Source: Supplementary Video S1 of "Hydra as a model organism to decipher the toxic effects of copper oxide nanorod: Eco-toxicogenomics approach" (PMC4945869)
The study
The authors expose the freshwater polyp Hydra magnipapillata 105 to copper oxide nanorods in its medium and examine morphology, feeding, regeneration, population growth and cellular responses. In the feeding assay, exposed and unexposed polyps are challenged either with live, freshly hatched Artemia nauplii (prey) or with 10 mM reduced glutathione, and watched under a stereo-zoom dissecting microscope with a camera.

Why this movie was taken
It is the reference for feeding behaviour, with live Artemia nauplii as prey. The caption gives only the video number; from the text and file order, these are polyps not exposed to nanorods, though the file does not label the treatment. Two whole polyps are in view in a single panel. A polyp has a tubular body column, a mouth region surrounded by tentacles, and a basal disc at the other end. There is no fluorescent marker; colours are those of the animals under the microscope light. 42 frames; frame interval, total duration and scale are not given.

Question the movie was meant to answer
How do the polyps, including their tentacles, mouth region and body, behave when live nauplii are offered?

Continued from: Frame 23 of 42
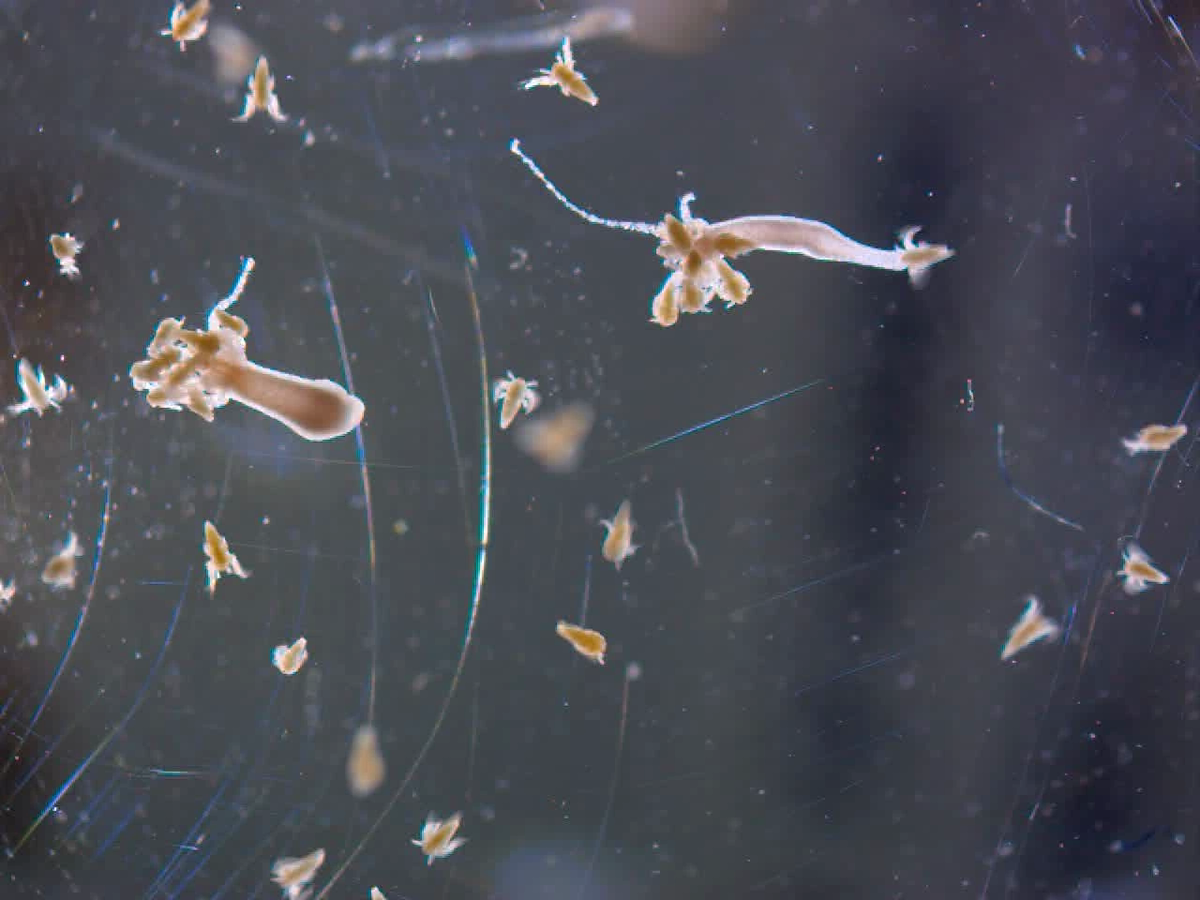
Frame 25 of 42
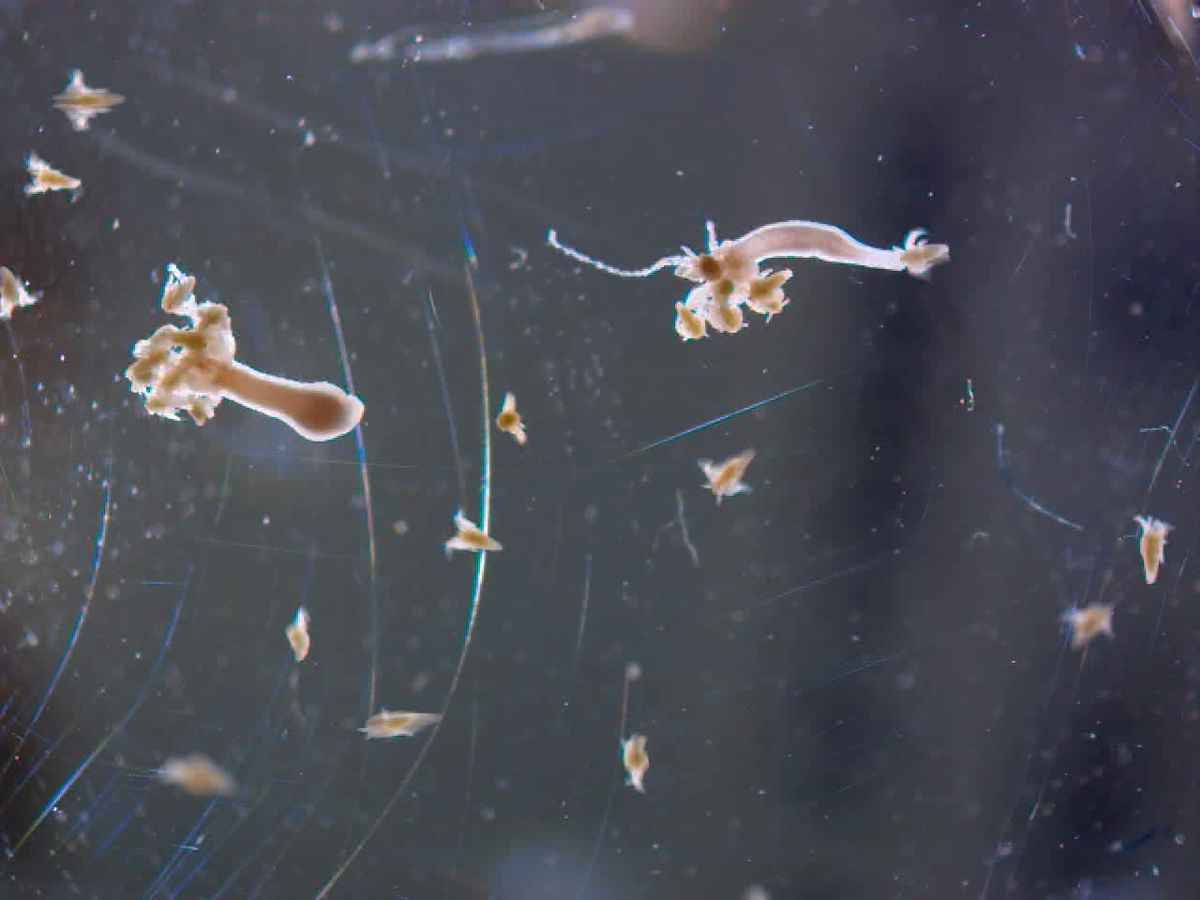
The lower Hydra probably makes another capture with its last free arm. A nauplius meets that arm partway along; the arm then shortens sharply and swings away from the column side, and the nauplius remains beside its remnant stalk. This fits nematocyst discharge followed by longitudinal muscle contraction, though some foreshortening is possible. The column narrows a little further behind the head while its basal end stays rounded and now looks darker, perhaps because gut contents are being squeezed toward it.

The upper Hydra continues to draw its head toward the fixed basal disc, now arching its column more strongly. Its empty long arm shortens slightly and sags with the head, but stays out. Two nauplii against the pale head now look rounder and darker, and the one that overlay the column has probably dropped into the row hanging below the head. The rounder pair may be being turned toward the mouth, but end-on prey would look the same, and no mouth opening or body bulge shows swallowing.

The nauplius at the basal disc changes limb posture without leaving, so it is probably stuck but alive, unlike prey held and poisoned by tentacles.

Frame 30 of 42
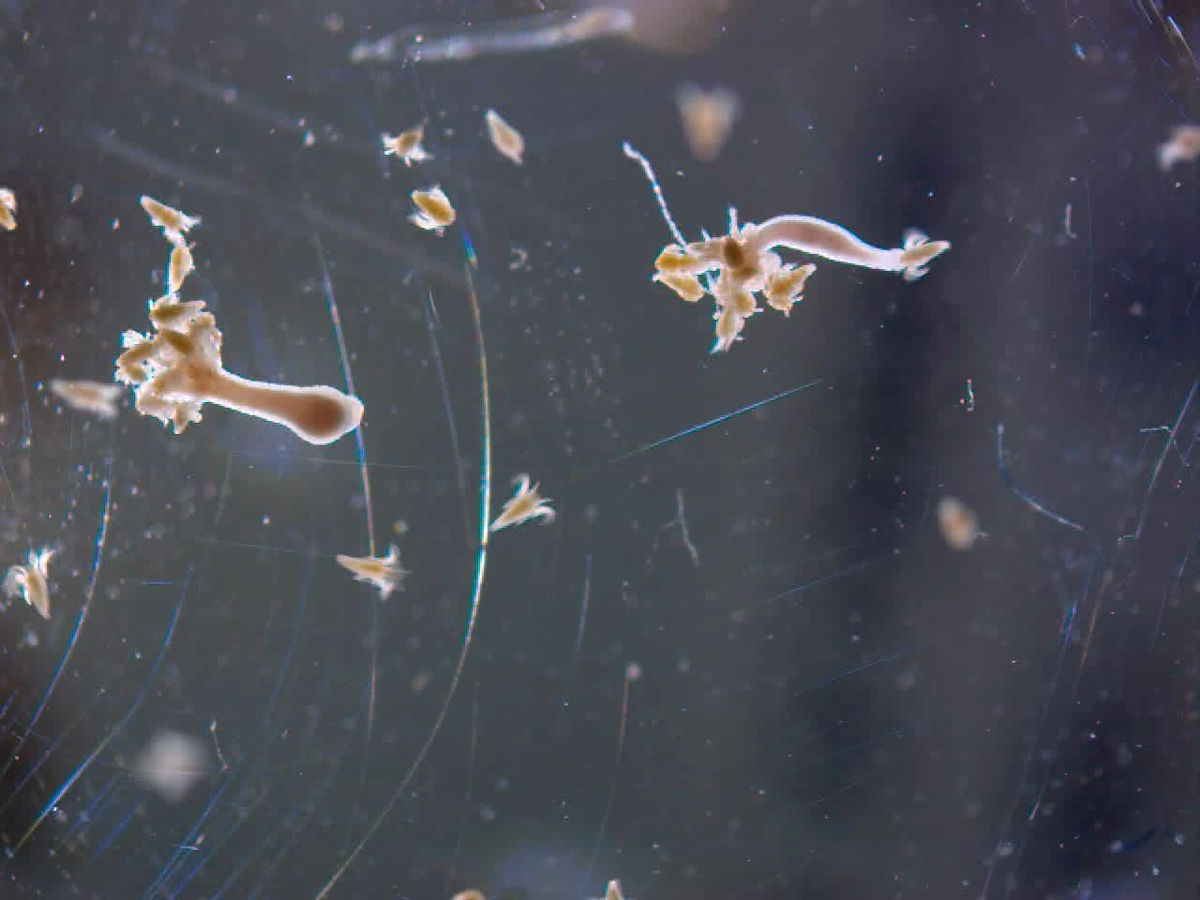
The upper Hydra completes another capture with its long arm, then frees an arm to hunt again. A nauplius meets the extended tentacle; the arm shortens and draws the prey into the head cluster, its tip still projecting beyond. An empty arm then curls out above the head and straightens in a new direction, while the prey stays in the cluster. If this is the same arm, it has probably passed the nauplius to neighbouring tentacles or shed its discharged nematocysts and relaxed; a different arm re-extending is also possible.

The lower polyp's upper arm, still holding its earlier nauplius, catches a second near its tip. The second swings with the arm as its outer part is drawn out, through muscle relaxation, struggling prey or both, and a third nauplius just touches the end, too recently to call caught. Another nauplius beside the column is not held, consistent with tentacles carrying most of the mounted stinging cells. The lower column lengthens by about another tenth and thins further behind the head.

The rounder, darker nauplius at the upper head keeps its place, so turning has not led to visible swallowing. Neither column gains a prey-like bulge, and the basal-disc nauplius stays stuck.

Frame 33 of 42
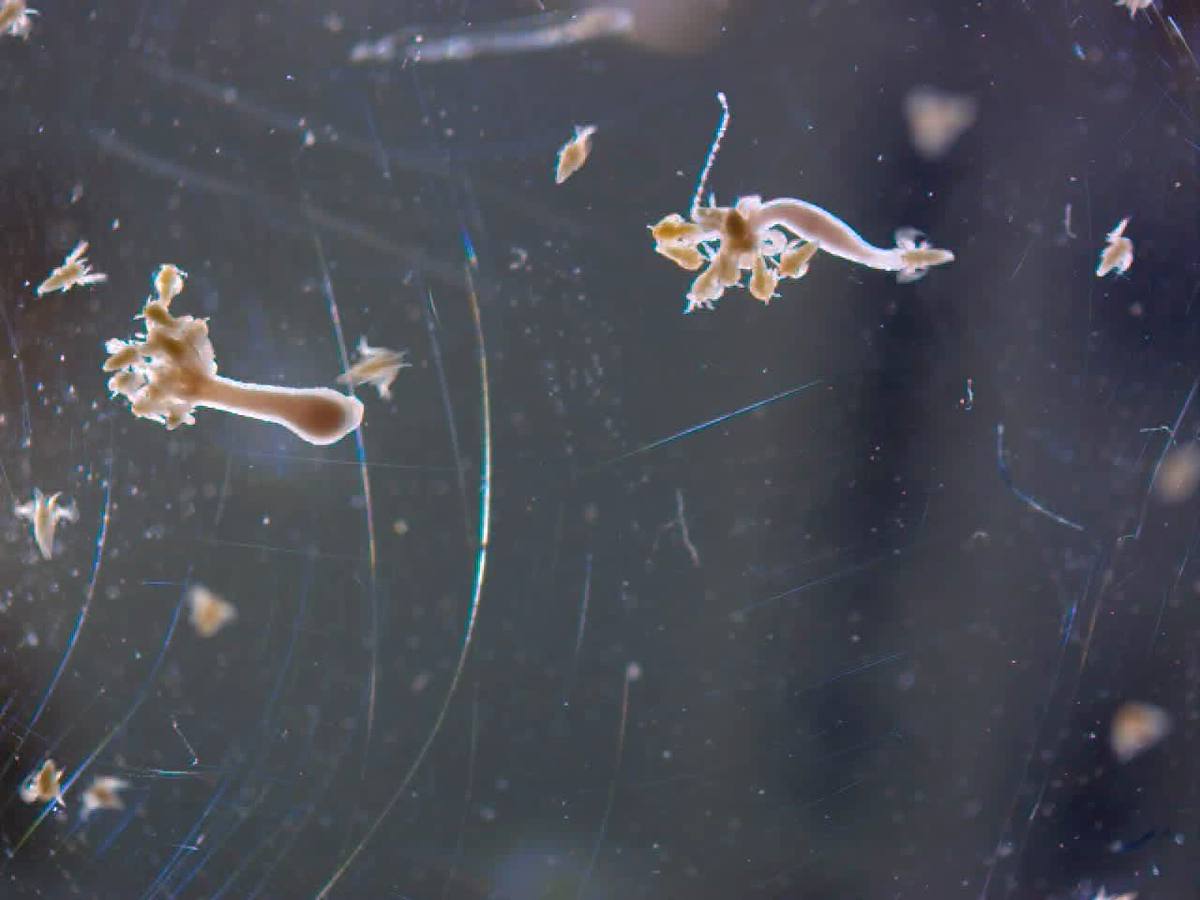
The upper Hydra pulls its dangling prey closer to the head while one arm keeps searching. The nauplii hanging below the head rise and spread into a compact row, a short stub arm curls down onto the head, and a tentacle coils into a ring on the column side. Stronger longitudinal muscle contraction on one side of an arm probably makes such curls, which resemble the inward writhing that glutathione evokes. The beaded free arm swings across toward the column side at nearly constant length, so this is bending at its base more than stretching.

The lower Hydra's upper arm keeps two nauplii, one near its base and one at its end, and draws the end one in slightly. The third, which had touched the end, left at once, so only the two that moved with the arm were captures.

The darker nauplius at the upper head stays put, and neither column bulges, so swallowing remains unproven. The nauplius at the upper basal disc still beats its limbs, supporting a stuck but living animal.

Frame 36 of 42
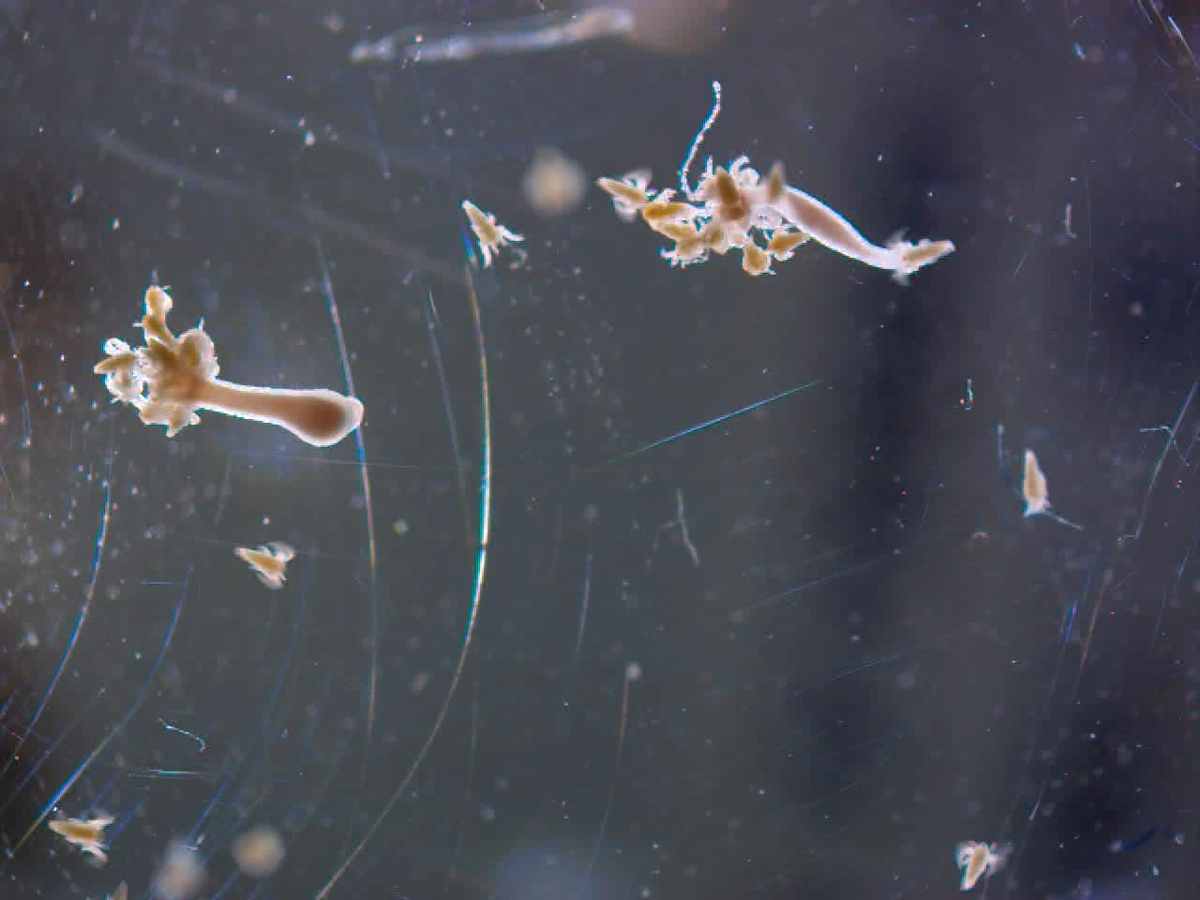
The upper Hydra relaxes its column while its tentacles keep folding prey against the head. The arch straightens and the head moves outward again as longitudinal muscle processes probably ease, so the earlier pull toward the basal disc was reversible. The hanging nauplii are drawn up closer, and short arms curl above the head, a writhing that fits the glutathione response. The beaded free arm coils briefly near its base yet stays extended. A new nauplius meets the cluster's outer edge and another overlies the column near the head, both too recently to call caught.

The darker nauplius at the head now shows a long, tapered end, so its rounder look was probably mostly an end-on view; partial swallowing is possible but unresolved.

The lower polyp curls arms into loops around its catch and slightly shortens its upper arm, bringing both nauplii on it nearer. The pale tissue on the column side of its head, present for some time, rounds up into a lobe with a dark prey inside its outline; it is either an arm curling round a nauplius or head tissue bulging around it. Its column shows no new bulge, so swallowing remains unproven.

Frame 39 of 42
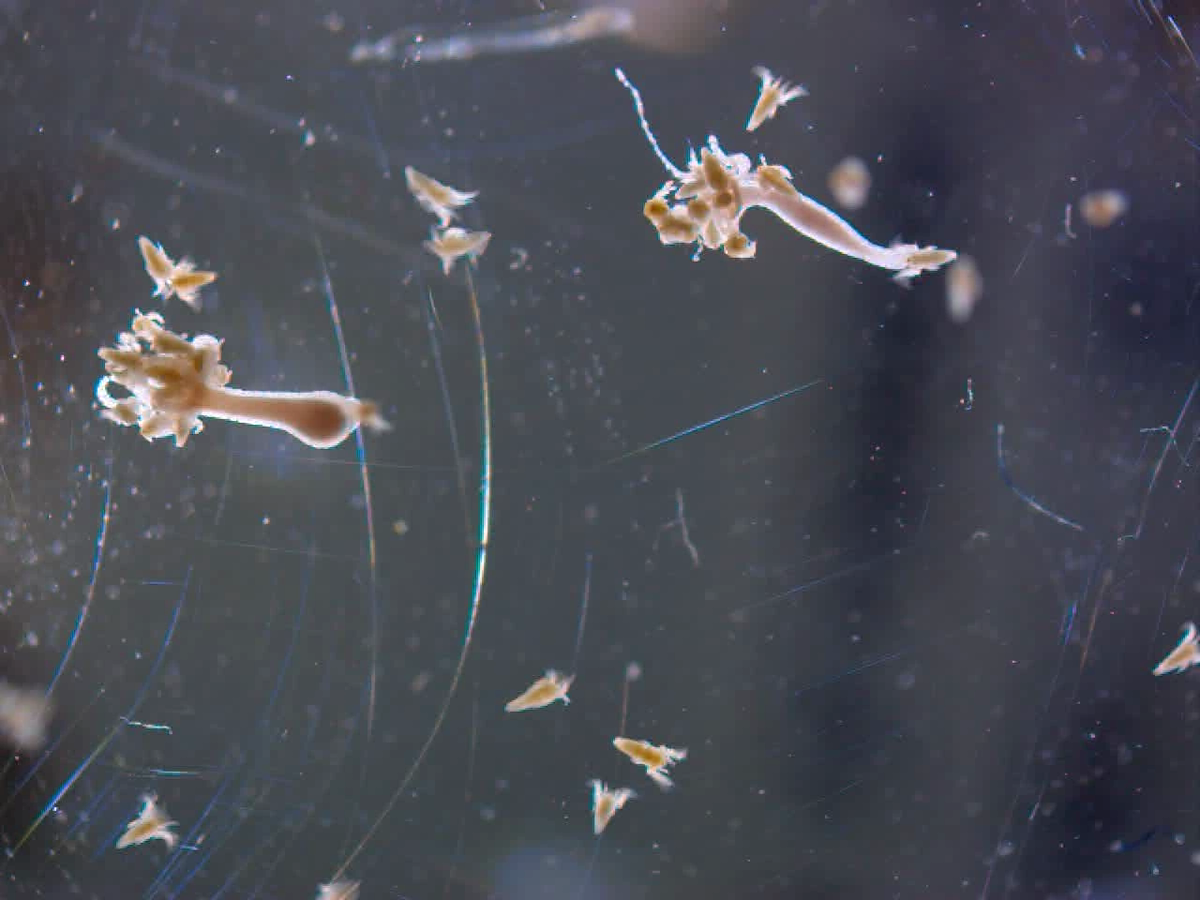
The lower Hydra finishes hauling in its last extended arm: the prey-bearing upper arm shortens until its nauplii sit among the packed catch, probably through longitudinal muscle contraction. Another arm curls into an open loop on the far side of the head. The pale lobe on the column side now looks more like a hooked arm, which weakens the idea of head tissue bulging around prey.

The upper Hydra keeps tightening its cluster while its beaded free arm swings outward and straightens, still available to hunt. The recent contacts at the cluster's outer edge and over the column were lost, so neither was a capture. The nauplius that had long hung at the column side turns against the column's underside and then appears across it near the head, leaving its old place empty; this is very probably one tethered prey swung over by its tentacle.

The nauplius pressed upright at the upper head has not shortened. A round dark spot at its base, near the head's centre, may be a second nauplius seen end-on or the mouth cone itself. Neither column bulges, so swallowing remains unproven. The upper basal-disc nauplius stays attached; a blurred one at the lower polyp's basal end is too recent to call stuck.

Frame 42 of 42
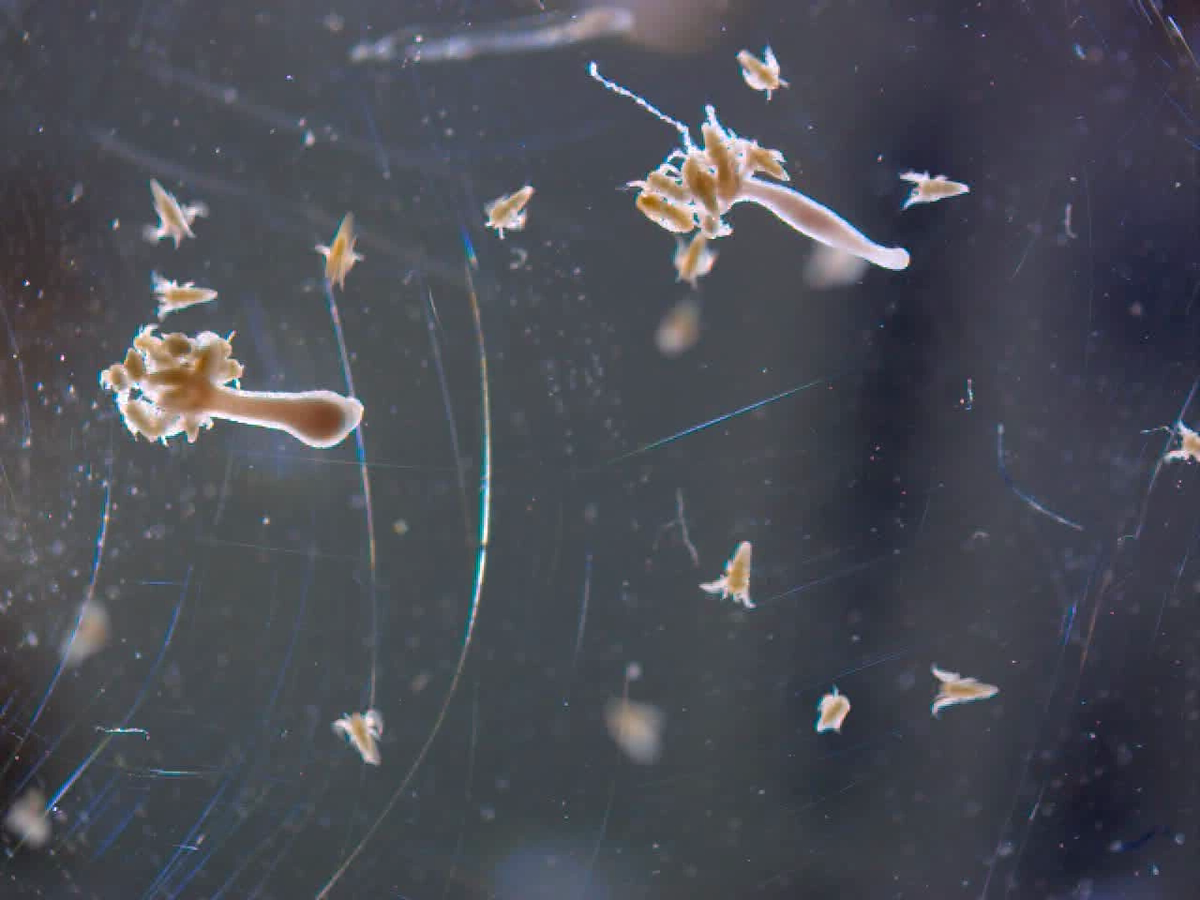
The upper Hydra loses the nauplius at its basal disc: after pivoting there, the animal is gone and the disc is bare and rounded. A swimmer nearby may be the same one. It had kept beating its limbs, so it was probably only stuck, perhaps in the glue the basal disc secretes, and not effectively stung as tentacle-held prey would be.

At its head, the nauplius on the column side stays through small shifts, supporting a tether. The catch packs closer while the beaded free arm swings further outward, still extended. A nauplius just below the cluster is too recent to call caught.

The lower Hydra tightens its open loop into the packed mass, leaving no arm extended, as continued longitudinal muscle contraction would produce. The nauplius at its basal end left at once, so it was only passing.

The movie therefore ends with both polyps holding many prey at the mouth region, their tentacles writhing as glutathione would evoke. The upright nauplius remains outside and neither column gains a bulge, so capture and gathering are shown, but swallowing is not.

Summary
Hydra hunts with tentacles whose battery cells carry nematocytes. From other work, prey contact discharges nematocysts, and glutathione from wounded prey evokes tentacle writhing, a tentacle ball and mouth opening [PMC5922975] through a diffuse nerve net and epithelial muscle processes. At frame 1 both polyps waited with tentacles spread. The nauplii arrived by frame 8, and neither column balled up. The lower polyp probably made its first captures by frames 9–10; the upper made a convincing one by frame 11. Loaded arms then shortened, kinked and looped, bringing prey to both heads by frames 13–15, probably through local contraction of longitudinal muscle processes. Free arms kept catching prey through frames 18–30, single arms sometimes holding two, though several contacts were lost. The upper polyp drew its head about a third closer to its basal disc by frame 30, by arching and some shortening, and was straightening again by frame 36. The lower polyp's column lengthened by about 60% between frames 15 and 27 and thinned behind the head. At frame 42 both held packed prey; the upper still extended one arm, the lower none.

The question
The movie answers it partly. Tentacle behaviour is clear: both polyps catch nauplii (frames 9–11), contract and bend loaded arms toward the head (13–15), keep hunting with free arms (18–30), and curl arms around the catch (33–42). In Video S3 of the same paper, whose treatment is also unlabelled, nauplii lie along one polyp's arms for many frames while the arms stay out, so hauling does not always follow contact. The columns do not withdraw; the upper one arches reversibly (23–42), and the lower one turns into side view (10–15), then truly elongates. The mouth is not answered: prey hides it, and no opening or swallowing is resolved by frame 42. Glutathione's role is inferred from other work. Two polyps, with no stated frame interval or treatment label, give a qualitative reference only.

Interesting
1. The lower Hydra thins behind its head by about a third (frames 18–30) and holds that neck to the end, while its basal half stays broad and darkens. Turning alone would not thin a tube, so the narrowing is real. In other work, tyrosine in the gut triggers a "neck" constriction that retains food during further feeding. An earlier meal squeezed basally, unseen swallowing or plain elongation could all do this; confidence in the cause is low. Starved and pre-fed polyps could be filmed from the side, with labelled nauplii.

2. Empty arms extend while neighbours hold prey (frames 15–30), suggesting local control, or too little glutathione to engage every arm. I am fairly sure of the behaviour, not its cause. Calcium imaging of neurons and epithelial muscle during single-arm contact, against uniform glutathione, would test this.

3. A nauplius sticks to the upper basal disc from frame 15, still beats its limbs, and is gone by frame 42. In Video S3 several nauplii gather at one polyp's basal end and remain, so this is not a single accident. The glue secreted by disc cells [PMC5080974] probably held it without effective stinging. Confidence is good for sticking and low for mechanism; nematocyst staining and prey survival after disc versus tentacle contact would distinguish them.

